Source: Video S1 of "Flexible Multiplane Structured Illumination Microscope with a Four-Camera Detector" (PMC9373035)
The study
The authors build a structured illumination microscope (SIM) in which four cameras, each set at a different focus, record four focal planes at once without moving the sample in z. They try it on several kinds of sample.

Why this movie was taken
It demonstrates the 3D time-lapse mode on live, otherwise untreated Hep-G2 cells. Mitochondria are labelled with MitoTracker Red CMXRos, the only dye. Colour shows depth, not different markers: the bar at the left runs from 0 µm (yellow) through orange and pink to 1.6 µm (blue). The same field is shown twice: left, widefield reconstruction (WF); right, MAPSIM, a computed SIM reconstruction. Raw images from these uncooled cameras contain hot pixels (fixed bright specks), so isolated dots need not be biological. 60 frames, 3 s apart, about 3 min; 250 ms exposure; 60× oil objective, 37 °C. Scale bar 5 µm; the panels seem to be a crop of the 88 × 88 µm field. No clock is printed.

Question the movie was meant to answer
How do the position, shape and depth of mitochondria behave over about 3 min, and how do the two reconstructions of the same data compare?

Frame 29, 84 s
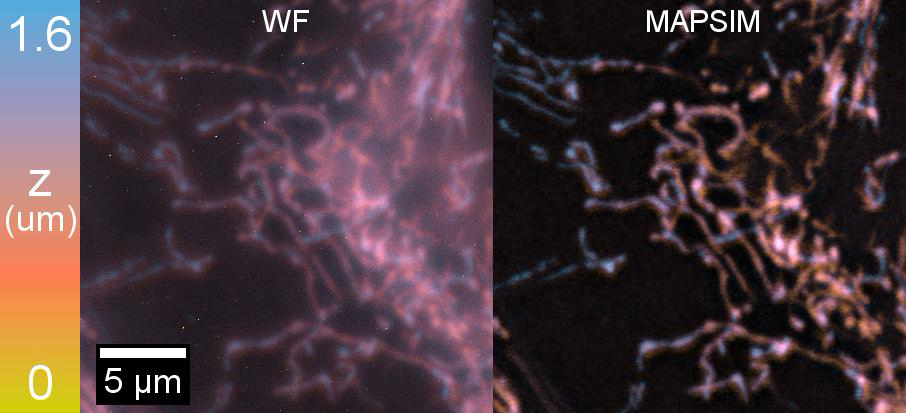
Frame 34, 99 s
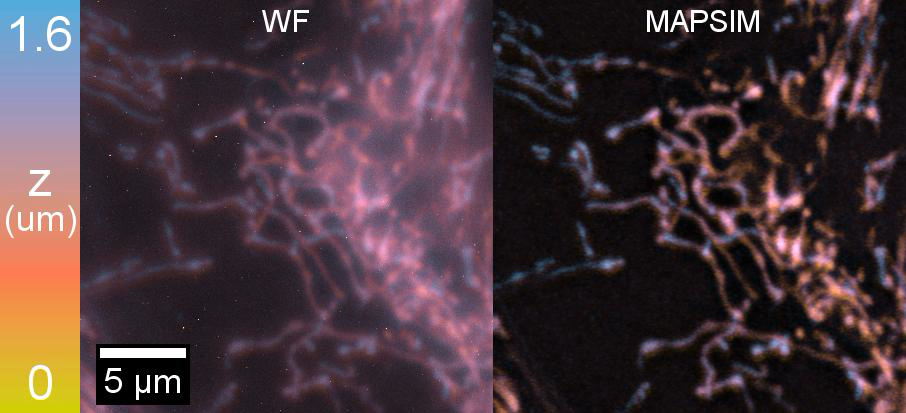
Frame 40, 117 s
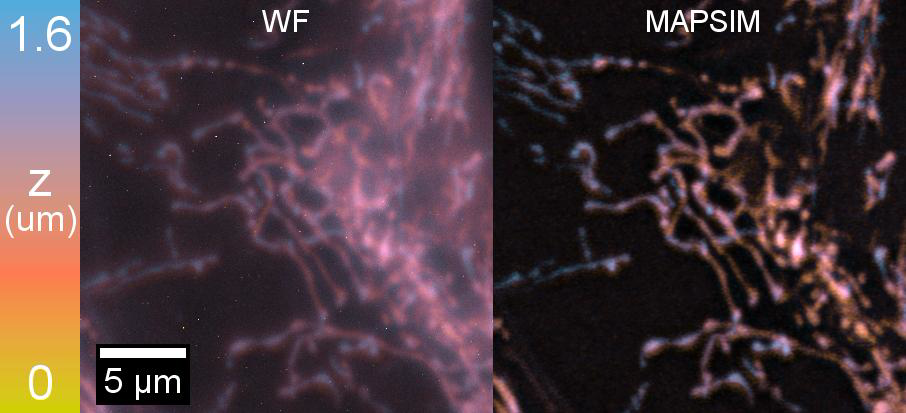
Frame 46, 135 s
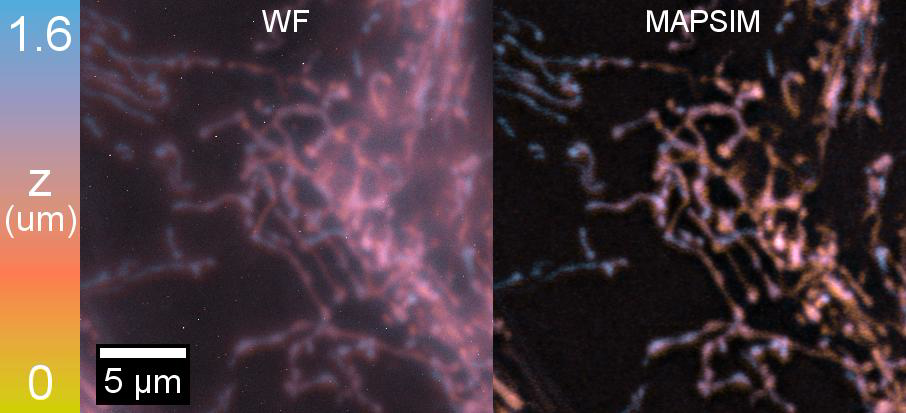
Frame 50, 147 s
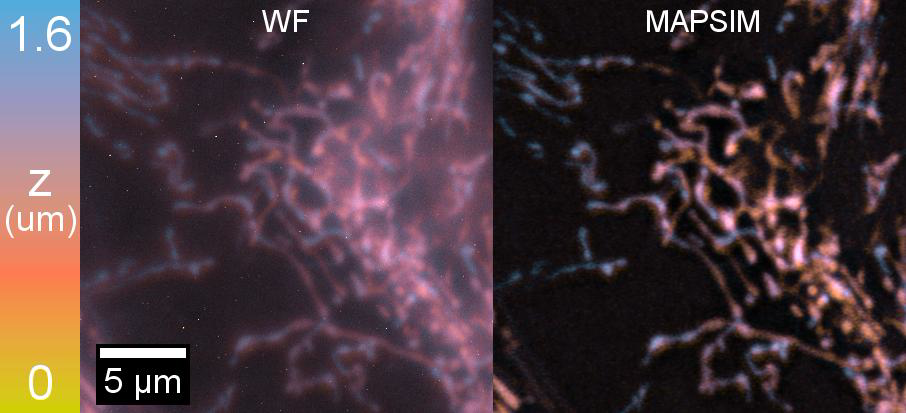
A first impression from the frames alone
Neighbouring tubules of one bundle lose their label one at a time, about 75 s apart. Seen: one tubule drops to a faint outline between about 75 and 81 s while its neighbour stays bright. A second follows at about 150-156 s, and little of the bundle remains at the end. Both losses happen in place and also show in widefield, so they are not only a reconstruction effect. Known: CMXRos binds covalently and can photosensitise mitochondria, so bound dye should survive simple depolarisation. Inference: all-or-none loss along a whole tubule suggests each is one electrical or matrix unit that fails by a threshold, perhaps permeability transition with loss of unbound dye or dye-bound small proteins. This bundle lies near the 0 µm end, whereas other dimming mitochondria lie near 1.6 µm, so one stage drift does not easily explain both. A local tilt of this cell could still do so.

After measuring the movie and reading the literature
Neighbouring mitochondria go dark one at a time
In one live liver-cancer cell under repeated imaging, two of three visible neighbouring mitochondria lost most of their dye signal in place within a few 3-second frames, 75 seconds apart; a separate collapse of each one's membrane charge is the likely but untested reason.

The cause cannot be tested here: there is no potential dye, matrix protein, raw plane or light-dose series. What can be tested is whether the label is really lost, and in 2 of 3 visible tubules of this bundle it is.

At the lower left, a neighbouring cell shows parallel mitochondria. The outermost, A, goes from 138 at frame 25 to 22 at frame 28 and stays near 20. Its neighbour B fails 75 s later, from 129 to 39 over frames 51-54. A third, at the corner, keeps its label to the end. The scale-bar box hides most of A in widefield, but the strip below it shows A's lower end dropping at the same frames.

Movement out of focus explains this poorly. Colour encodes depth, and colour fractions are the same before and after each loss. Widefield light around A falls in every window up to 40 px either side, and does not reappear at the flanks. A faint outline stays, and the drop ends at a thin neck beyond which intensity is unchanged at that moment. In the paper's Figure 4 A is a unit of about 8 µm, present at 60 s and missing at 120 s between bright ends.

My reading (inference) is that each tubule lost its membrane potential separately and unbound dye escaped. Several results do not help it. A's rise before failure is mainly recovery from an earlier dip that came with a colour change, and B shows no clear rise. The spared end beyond the neck fades slowly later, and an object at the depth limit vanishes and returns. Across the field, abrupt drops outside A and B are no more frequent than in the time-reversed movie: 4 of 548 against 4 of 538. I therefore claim nothing for other mitochondria. Permeability transition and protein release remain untested.

The nearest published result uses the same dye under SIM: averaged MitoTracker Red signal rises, then falls, attributed to phototoxic depolarisation. Single mitochondria losing about 85% of TMRE signal, and whole filaments depolarising after laser damage, are also known. A review of dyes says CMXRos is retained after depolarisation, which A and B seem to contradict if they depolarised. Loading at a printed '1 mM' and imaging in PBS make dye-driven damage plausible.

The paper pictures the missing tubule in Figure 4 but does not mention it. What is left as new is a clear tubule-by-tubule view of a known kind of label loss, in one cell.

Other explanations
1. Drift, tilt or movement in depth (about 5%). For: only 1.6 µm is sampled; a blue object elsewhere vanishes and returns; A's earlier dip came with a colour change. Against: at the losses themselves colour is unchanged, widefield light falls without spreading, the outline stays, and the tubule just beyond the neck is unchanged.

2. Retraction or snapping (about 3% for A, 7% for B). For: B's lower end rounded or snapped back at frame 41. Against: B fades in place at frames 52-54 with no bright object appearing nearby.

3. Photobleaching (under 2%). It should be gradual and shared; the third tubule keeps its label.

4. Inner-membrane rupture or permeability transition, releasing free dye and possibly dye-bound proteins: about 10% as a separate cause without prior depolarisation, and perhaps a third of the cases inside the best explanation. Untested.

5. Transient depolarisation that would recover later (a form of the best explanation). A stays dark for about 99 s, with only a rise from about 20 to about 30.

6. Reconstruction artefact (under 1%): widefield shows the steps where it is visible.

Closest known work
Nearest, PMC8161535 (opened): MitoTracker Red CMXRos under Hessian-SIM brightens, then loses fluorescence, and mitochondria swell; attributed to phototoxic depolarisation. Same dye, similar microscope, same kind of loss. Differs: averaged curves, not single tubules failing one by one; the brightening step is not clearly matched here.

PMC6856616 (opened): single mitochondria flicker with about 85% TMRE loss, and laser damage depolarises a whole filament (it cites Amchenkova 1988, Skulachev 2001). Same single-organelle unit. Differs: reversible dye, second marker, targeted laser or transient event.

PMC9146742 (opened): model of photon-stress TMRM data, transient then permanent pore opening, stochastic in time; heart cells.

PMC3981180 (opened): depolarisation of single and coupled mitochondria, mostly transient.

PMC12464782 (opened): MitoTracker Red label moves off mitochondria during SIM.

PMC3587568 (opened): TMRM release from single neuronal mitochondria.

PMC11083894 (opened): describes CMXRos as retained after depolarisation.

PMC6009383 (abstract only): CMXRos plus laser irradiation causes rapid potential loss.

Left as new: only that this dye shows the loss tubule by tubule, 2 of 3, in one cell.

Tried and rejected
Withdrawn: 'A brightens before failing' as dequenching, because the rise largely recovers an earlier dip with a colour change. Withdrawn: other sudden losses in the field; outside A and B, 4 of 548 spot-windows against 4 of 538 time-reversed, and the candidates viewed were mostly movement, a gradual fade or a reversible disappearance. Not claimed: take-up of lost dye by B (103 at frame 26, 124 at 27, within its scatter). Not claimed: a travelling front; at frame 26 the lower part of A was at 0.8 and the top at 1.0-1.15, but raw images are combined over time. Defocus, bleaching and reconstruction artefact were tested and disfavoured. PMC125942 was not available; a last search was refused.

